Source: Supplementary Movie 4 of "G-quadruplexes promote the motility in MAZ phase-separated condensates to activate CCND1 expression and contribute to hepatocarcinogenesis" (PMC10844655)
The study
The authors study MAZ, a human zinc-finger transcription factor, and G-quadruplexes (four-stranded structures folded by guanine-rich DNA) from the promoter of the cell-cycle gene CCND1. They ask how this DNA affects the condensates that MAZ forms, and what this means for gene activity in liver cancer cells.

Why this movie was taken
It belongs to the test-tube part of the work; there are no cells. Purified mCherry-tagged MAZ (red), made in bacteria, is mixed with an annealed CCND1 G-quadruplex oligonucleotide. The methods describe such DNA as FAM-labelled (green), so yellow should be overlap of the two signals; the movie's caption does not state the colours. The usual buffer for these mixtures contains salt and 10% PEG 8000 as a crowding agent, with the sample between slide and coverslip. Companion movies show MAZ, or a fragment of it, in vitro without DNA. Single panel; scale bar 25 µm. White arrowheads are the authors' marks and are not explained. No clock is printed; the frame interval and total time are not stated, and many frames are repeats.

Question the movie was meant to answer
How do neighbouring droplets of MAZ with this DNA behave over time, in particular when they touch?

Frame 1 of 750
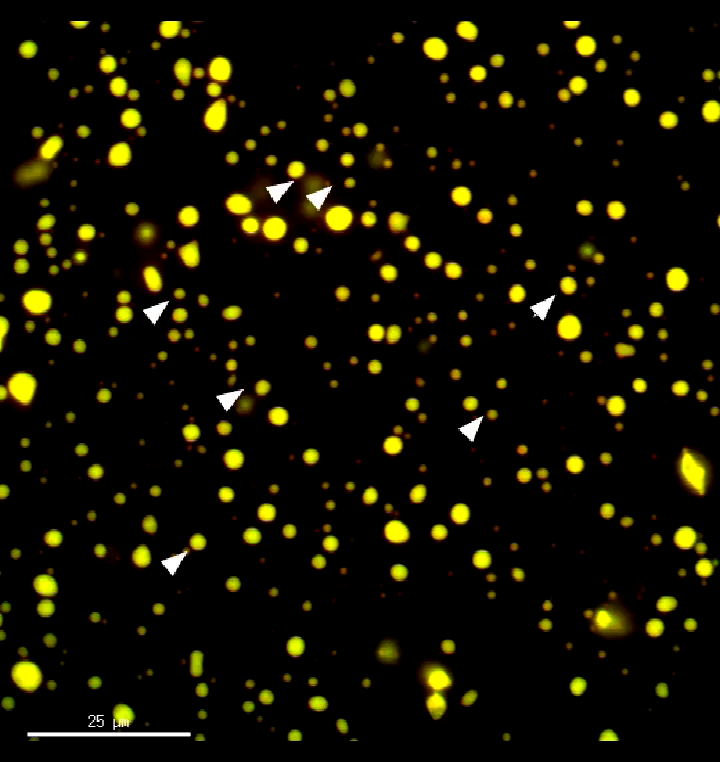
Purified MAZ and the CCND1 G-quadruplex have already condensed together into hundreds of separate droplets, because mCherry-MAZ and the signal expected from FAM-labelled DNA overlap in nearly every body, against a dark surrounding solution. MAZ has several zinc fingers that bind guanine-rich DNA, plus low-complexity stretches. Probably these weak, multivalent contacts, between proteins and between protein and G-quadruplex, hold the dense phase together, while PEG crowding favours demixing. This frame alone cannot separate the DNA's contribution from that of PEG.

The population is mixed in size, from specks well under 1 µm to droplets about 4 µm across. Most are round, as expected when surface tension shapes a liquid, but roundness does not prove fluidity. Some are oval, pear-shaped or paired, and one is angular. These could be fusions caught partway, droplets pinned to the glass, or stiffer material. Blurred bodies lie outside the focal plane, so some droplets may still be settling. The smallest specks look relatively richer in mCherry, though saturation of bright droplets makes composition hard to compare.

The test is contact: liquid droplets should merge and round up, whereas gel-like ones should stick and keep their outlines. The arrowheads mark small droplets with close neighbours, possibly future encounters; no fusion can be claimed yet.

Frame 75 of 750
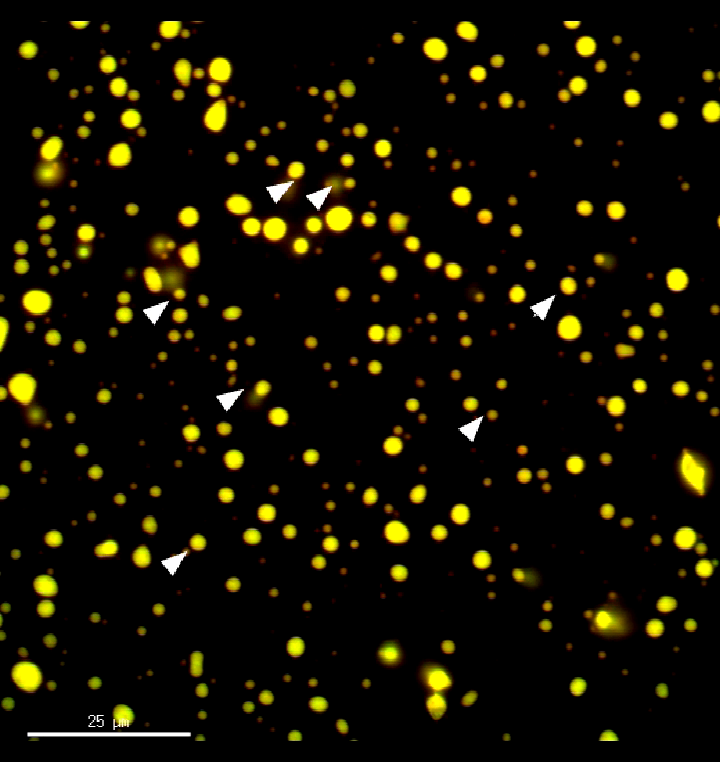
Two populations now separate: most MAZ-G-quadruplex droplets hold position, probably resting on or stuck to the glass, while blurred, suspended ones drift and settle among them. One has come into focus beside the largest droplet of the upper cluster. Above and to the right of that cluster, another comes down onto a small resident before mid-interval, and one larger, round droplet replaces both. This is probably the first coalescence here, and it leaves a round product.

A second contact lies left of the lowest arrowhead: a newcomer lands next to a resident droplet, forms a pair, and the two become one oval body. This looks like coalescence not yet rounded up, so surface tension can pull the dense phase together, though not always into a circle at once. At upper left, an elongated, two-lobed suspended body becomes compact, probably another merger, although tumbling could look similar.

Several arrowheads now seem to mark landing sites: near three of them, drifting bodies approach or overlap fixed droplets without clearly joining. Neighbours already on the glass stay separate, and the angular body keeps its shape, so it may be stiffer or pinned.

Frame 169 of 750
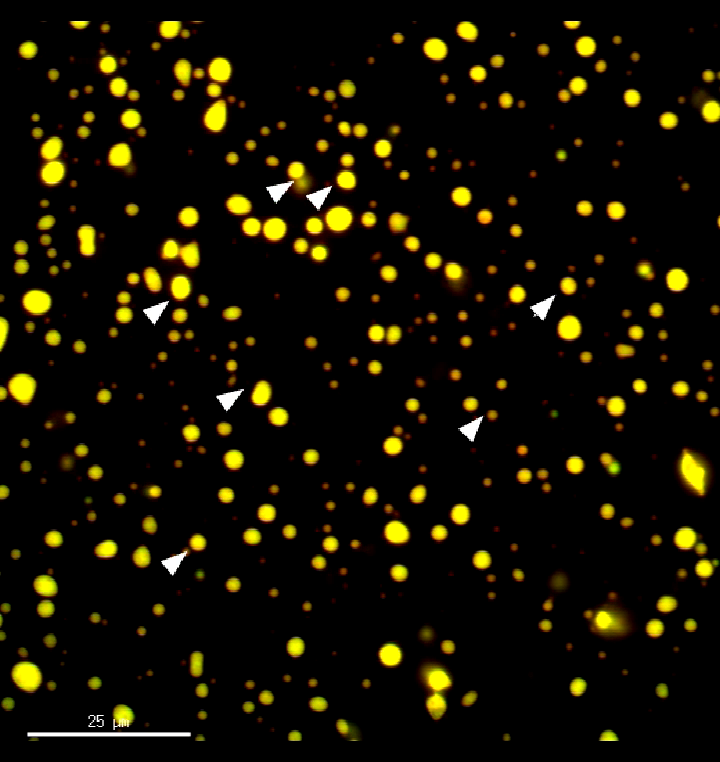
MAZ-G-quadruplex droplets now clearly coalesce as suspended ones land on residents, so the dense phase can flow. At the central arrowhead, a settling droplet touches a resident, forms a two-lobed body, then becomes one smooth egg shape. At the left arrowhead and the right-hand one of the upper pair, larger newcomers land on small residents, leaving a single bigger droplet. These joins strengthen the earlier idea that arrowheads mark encounters. Probably protein-protein and protein-DNA contacts break and re-form, letting surface tension reduce the interface.

Relaxation is uneven: the central droplet joins quickly but stays elongated, while a pair at left keeps two lobes with a shallow waist. High viscosity or pinning to glass could explain this. Other newcomers settle against neighbours without merging, perhaps because they barely touch. One body still hovers at the upper-left arrowhead. The greener, FAM-like tint of blurred arrivals may reflect focus differences between channels rather than extra DNA.

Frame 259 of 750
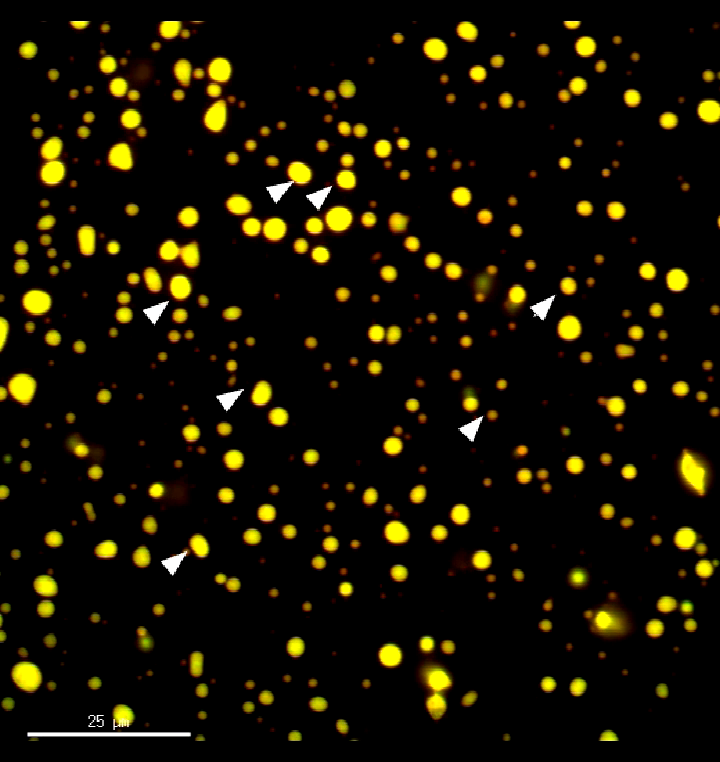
Suspended MAZ-G-quadruplex droplets keep settling and feeding residents, and two more arrowheads now mark fusions. At the upper-left one, the hovering body touches its resident, forms a two-lobed shape, then becomes one larger, smooth oval. At the lowest, the resident enlarges late in the interval into a tilted oval, probably after another landing. At the upper right edge, a large resident takes in an arrival and becomes almost round.

Rounding therefore varies. The two-lobed body at left has slowly lost its waist but remains elongated, and the egg at the central arrowhead has barely rounded. This fits a viscous fluid whose final relaxation is held back in places, probably by adhesion to the glass; stiffening of the protein-DNA network could also contribute.

Overlap alone does not ensure merging: a suspended body over a small droplet at right drifts off and settles separately, so they were probably at different depths. Several arrivals lose their FAM-like tint as they come into focus, supporting a focus difference between channels. Settled droplets also show a slow fall in FAM-like signal, about 8% since the start, while mCherry does not fall; bleaching is the simplest reading, though slow DNA loss is possible. Another body now hovers above a droplet beside the lower-right arrowhead, not yet joined.

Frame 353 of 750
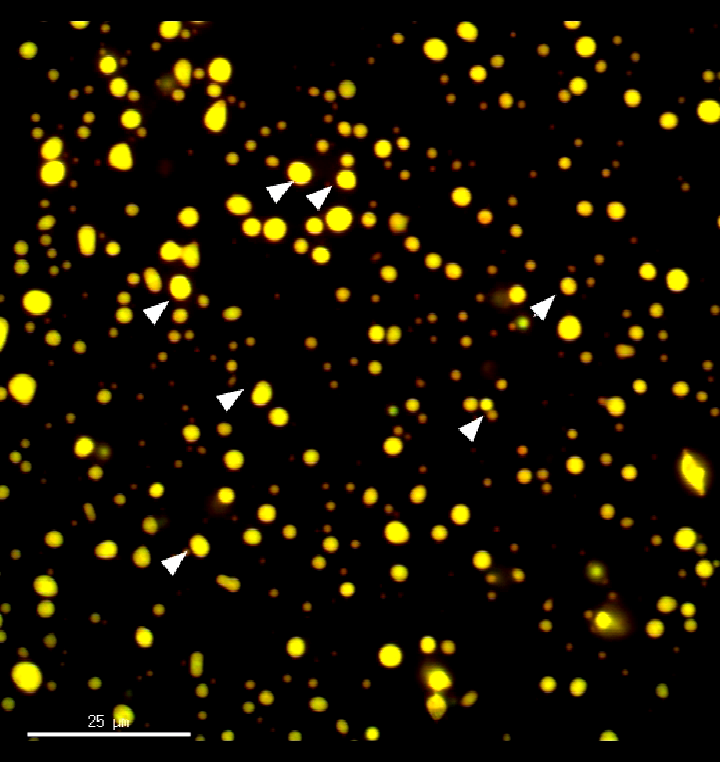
MAZ-G-quadruplex droplets keep merging as suspended ones land, and relaxation speed still varies. At far left, a hovering body joins a resident early in the interval, and the enlarged droplet is nearly round, while at lower left another hovering body joins a small resident and leaves one larger oval. These rapid joins fit a dense phase whose molecules can still rearrange.

Droplets in the focal plane can also connect sideways. Below and to the right of the lowest arrowhead, a small, recently settled droplet shifts against its neighbour and the two become one rod-like body, and a bridge fills in between the close pair above the left arrowhead. A slight shift probably closed the first gap; small growth or an unseen droplet could have closed the second. Adhesion to glass may then slow rounding.

At the lower-right arrowhead, the hovering body slips past the droplet beneath it and settles between that one and the marked small droplet. All three remain distinct, so close approach has not yet become fusion. The older oval at the central arrowhead barely changes and the one at the lowest arrowhead rounds only slightly, consistent with pinning or high viscosity.

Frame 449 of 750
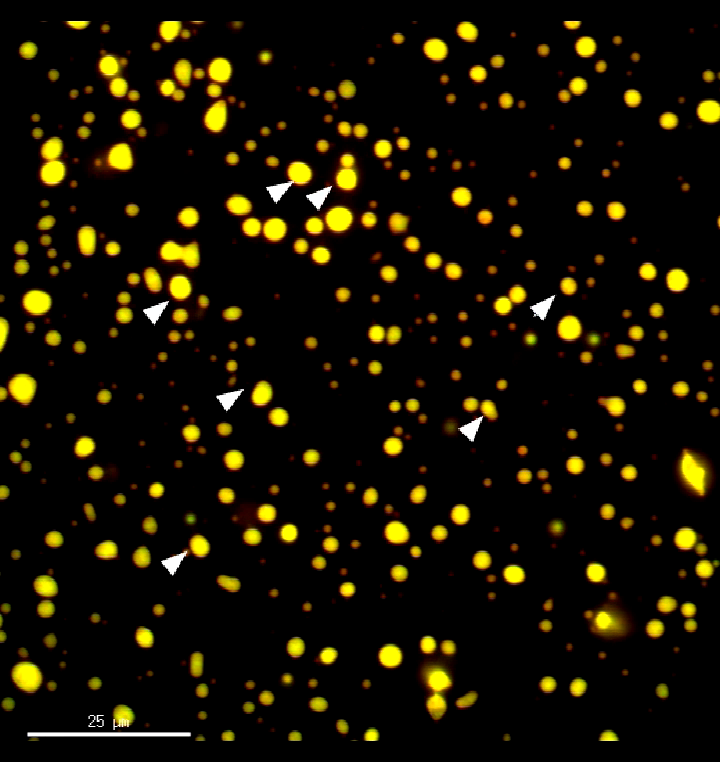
The small MAZ-G-quadruplex droplets at the lower-right arrowhead now fuse, so the close approach described earlier becomes coalescence. The newly settled droplet first touches the marked one, then their boundary disappears before mid-interval, leaving a tapered oval that rounds only slowly. The third droplet beside them stays separate, probably because a thin gap remains. Protein-protein and protein-DNA contacts can therefore still rearrange enough to join two settled bodies, while viscosity or glass adhesion probably slows final rounding.

A landing toward the lower right goes faster: a suspended body meets a small resident, and one larger, smooth oval soon replaces them. At the right-hand arrowhead of the upper pair, the marked droplet grows by about a third in area, probably by taking in out-of-focus material above it, and now presses against the small droplet beyond it without merging. By contrast with the fusions, a newcomer left of the right-hand arrowhead also settles against a resident and keeps its own outline through the interval, so apparent contact is still not enough to guarantee fusion. The bridged pair at left and the older ovals barely relax. Fewer bodies hover than at the start, consistent with settling depleting the suspended pool.

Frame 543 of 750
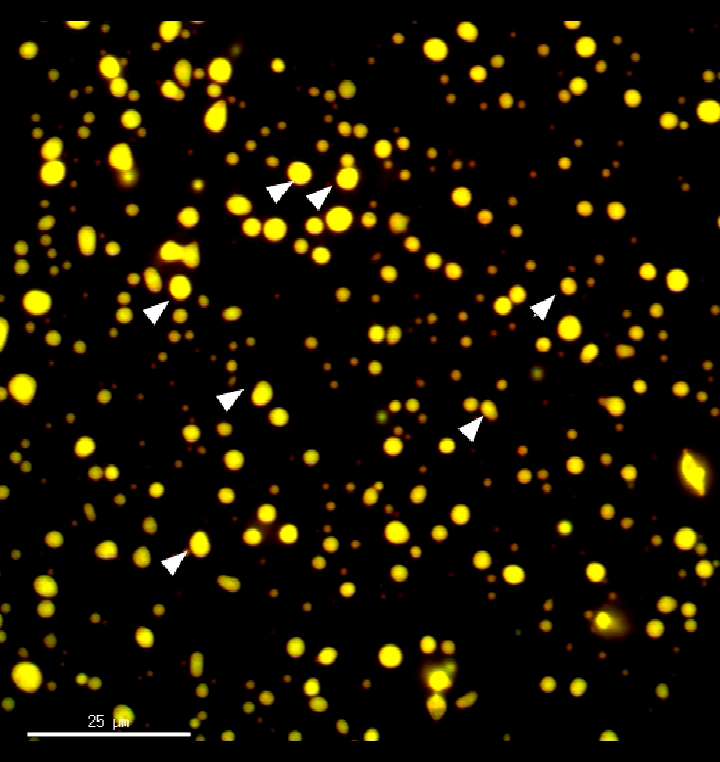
MAZ-G-quadruplex droplets still coalesce late in the series, so the dense phase has not lost its ability to flow. Below the right-hand arrowhead, a suspended body lands on a small resident and the two soon form one tilted oval. At upper left, a recently settled droplet and its small neighbour become a single tapered body with a dimmer tail. At the lowest arrowhead, a hovering speck drifts onto the oval and disappears into it, and the droplet grows taller.

Many newcomers instead settle on open glass, some beside residents, and stay separate. Encounter, not just fluidity, therefore limits growth once droplets stop moving. One small arrival lands against a droplet in the lower centre and keeps its own lobe, perhaps because it has only just touched.

The bridged pair at left keeps its waist, the fused droplet at the lower-right arrowhead stays tapered though slightly shorter, and the pair left of the right-hand arrowhead remains two bodies. Adhesion to glass or local stiffening could explain this persistence; the continuing fusions argue against the whole population having gelled.

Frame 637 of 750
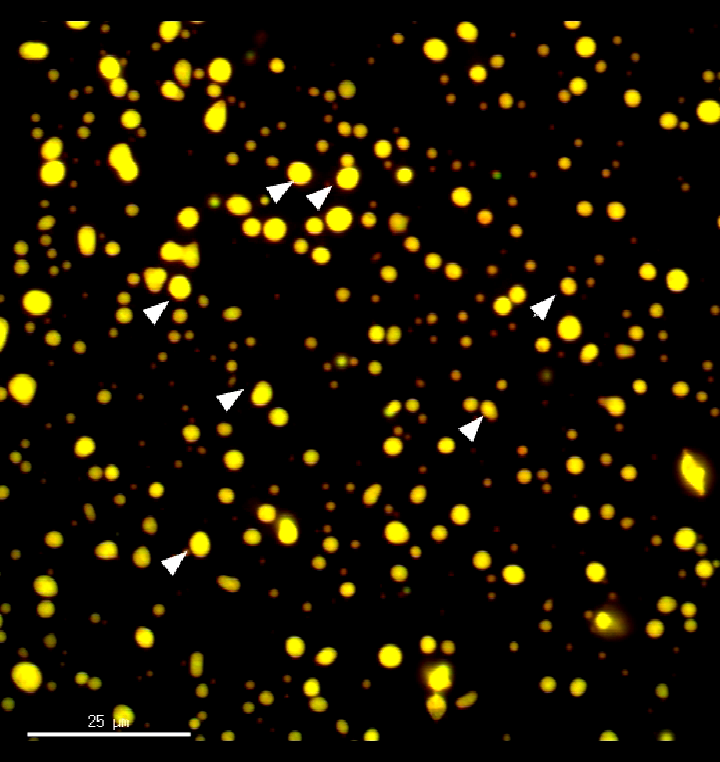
MAZ-G-quadruplex droplets still fuse when suspended ones land, so the dense phase remains able to flow this late. To the right of the upper pair of arrowheads, an arrival engulfs or joins a tiny resident and leaves one nearly round droplet. At the upper-left edge another landing produces a sideways oval, and the small oval beside the left arrowhead takes in another arrival and broadens into a blunt triangle. To the right of the lowest arrowhead, suspended material is just starting to join a round droplet.

Shape recovery still varies. In the lower centre, the small lobe noted earlier merges early into its neighbour, but the resulting tilted rod barely rounds afterward. A larger droplet at upper left joins the body hovering at its edge, yet keeps two lobes. The round product formed where the arrival came down almost on top of its partner, whereas these landed alongside and may grip the glass at two footprints. Landing geometry and adhesion may therefore matter as much as viscosity; local stiffening remains possible.

One suspended droplet settles alone at lower right, without a partner. The marked droplets and the bridged pair scarcely change, so growth still depends mainly on new arrivals.

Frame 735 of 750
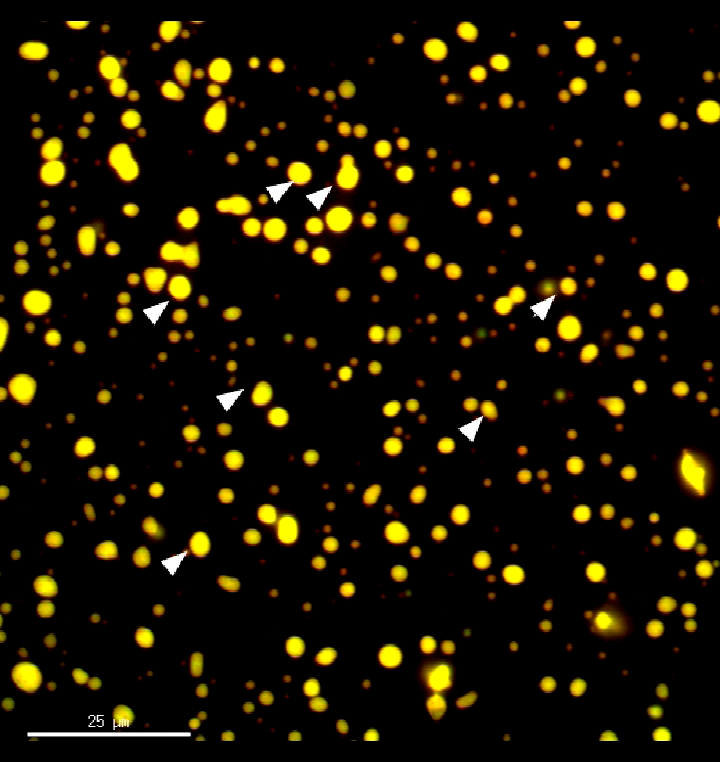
MAZ-G-quadruplex droplets are still coalescing near the end of the series, including two pairs of neighbours that had long sat side by side. At the right-hand arrowhead of the upper pair, the marked droplet stretches toward the small one above it, and a neck joins them into a bowling-pin shape. Faint suspended material lingers beside the marked droplet as this begins, then drifts off toward the largest droplet of the cluster. The joined body gains no clear area, so the long-standing contact itself probably gave way. Left of the right-hand arrowhead, the pair that had stayed two bodies also gains a neck while another suspended body passes over it. Surface tension should pull both pairs toward one rounded body, so the persisting lobes point to high viscosity or adhesion to glass.

Just below and left of the upper arrowheads, a hovering speck lands on an oval and fuses early, leaving a blunt tail that hardly retracts. A small droplet near the upper right doubles in area yet stays nearly round, probably by absorbing an arrival. Another speck settles alone near the centre. At the right-hand arrowhead a body, probably the one that passed the newly necked pair, hovers beside the marked droplet without joining, so fusion there remains unproven. The older waisted and angular bodies keep their outlines.

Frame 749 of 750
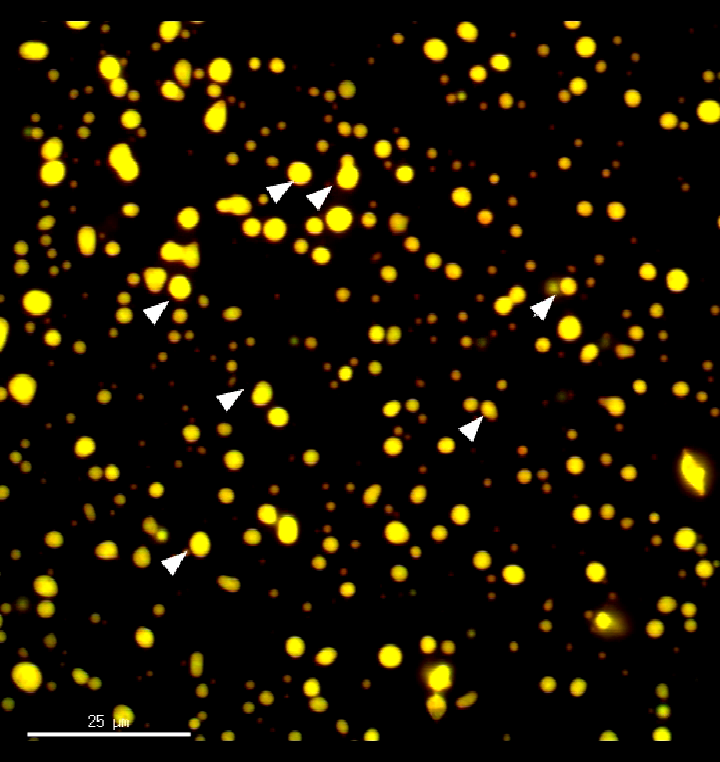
MAZ-G-quadruplex droplets complete no clear new fusion in this short closing interval; suspended ones keep jostling and settling among residents that stay fixed. At the right-hand arrowhead, the hovering body edges up to the marked droplet until their outlines meet, but it stays blurred and separate, so it probably still lies above the focal plane. Above and left of the lowest arrowhead, a blurred speck sharpens into a small droplet against its neighbour, also without joining yet. Other faint bodies shift or fade, as expected for Brownian motion through the focal plane.

The bowling-pin droplet keeps its neck and the bridged pair its waist, again fitting high viscosity or glass adhesion, though this interval is too brief to decide.

Across the movie, contact often led to coalescence but incomplete rounding, so the dense phase behaves as a viscous, probably surface-pinned liquid. Without a DNA-free comparison here, the G-quadruplex's effect on that fluidity remains unresolved.

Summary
MCherry-MAZ and the CCND1 G-quadruplex share a dense phase, already split into hundreds of droplets at frame 1. Weak, multivalent protein-protein and protein-DNA contacts probably hold it together, aided by PEG crowding. Most droplets rest on the glass and barely move, while suspended ones drift down among them. Droplet-covered area rises by about a quarter while the number stays near 330-350, so growth depends largely on arrivals.

By frame 169, droplets landing on residents at the central, left and right-hand upper arrowheads had fused into single bodies. The upper-left resident merged by frame 259, and the lowest enlarged, probably the same way. Neighbours already in the focal plane also joined: a bridged pair appeared at left by frame 353, and the lower-right pair fused by frame 449. Landings still produced fusions by frames 543 and 637. By frame 735 necks joined two long-separate pairs, one at the upper arrowheads and one left of the right-hand arrowhead. Many fused bodies rounded slowly and incompletely, probably through high viscosity or adhesion to glass. Frame intervals are unknown and frames repeat, so no rates follow.

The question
Neighbouring MAZ-DNA droplets often coalesce when they touch, so the dense phase can flow, but many products stay oval, tapered or waisted. The movie answers the question partly. Frames 75 to 169 (central arrowhead), 169 to 259 (upper left) and 353 to 449 (lower right) show contact followed by a single body. The pair bridged by frame 353 and the necks formed by frame 735 show joining without full rounding.

Close approach does not guarantee prompt fusion. Two large neighbours at the far upper left sit side by side from about frame 119 to the end and still read as two bodies, and the pair left of the right-hand arrowhead waited from about frame 399 to 699 before a neck formed. The body beside the right-hand arrowhead remains separate at frame 749, probably at another depth.

This movie has no DNA-free control. In the companion movie of MAZ alone, droplets also form and fuse, and two marked products stay elongated (length about 1.7 and 1.5 times width). The DNA is therefore not needed for fusion or for incomplete rounding; whether it changes their speed is open. FAM does not report folding either: MAZ can unfold the HRAS G-quadruplexes, though not the CMYC one (PMC4117790), so the DNA in these droplets may not all stay four-stranded.

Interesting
1. Slow, incomplete rounding. The two-lobed body at left goes from 1.95 times longer than wide at frame 169 to 1.66 at the end, and the bridged pair keeps its waist, while some products, mainly where an arrival landed nearly on top of its partner or joined a larger droplet, become almost round. Glass footprints may resist surface tension, or the dense phase may be very viscous or stiffen locally. I am confident of the persistence, not the cause; adhesion to glass can alter condensate properties (PMC11145189). Passivated glass, fusion in optical tweezers and FRAP of both labels would separate these.

2. Little ripening. None of 77 isolated droplets under 1.4 µm disappears, and their mCherry signal typically stays within about 5% from first to last frame. Exchange through the dilute phase may be slow, or the movie short. Confidence is good for the persistence, low for its meaning. Timed volume measurements and mixing of differently labelled droplets would test exchange.

3. Fading DNA signal and unequal composition. In droplets that do not move, the FAM-like signal falls by about 15% while mCherry does not fall, and displayed FAM drops most in the smallest specks, which already looked mCherry-rich. Bleaching is likely, exaggerated in dim specks by the display; DNA leaving the droplets is possible. Separately, an angular body about 7 µm long never rounds and could be a solid aggregate. Confidence is high for the fading, low for its cause. Reduced illumination, swapped dyes, FRAP and salt dissolution would test these ideas.

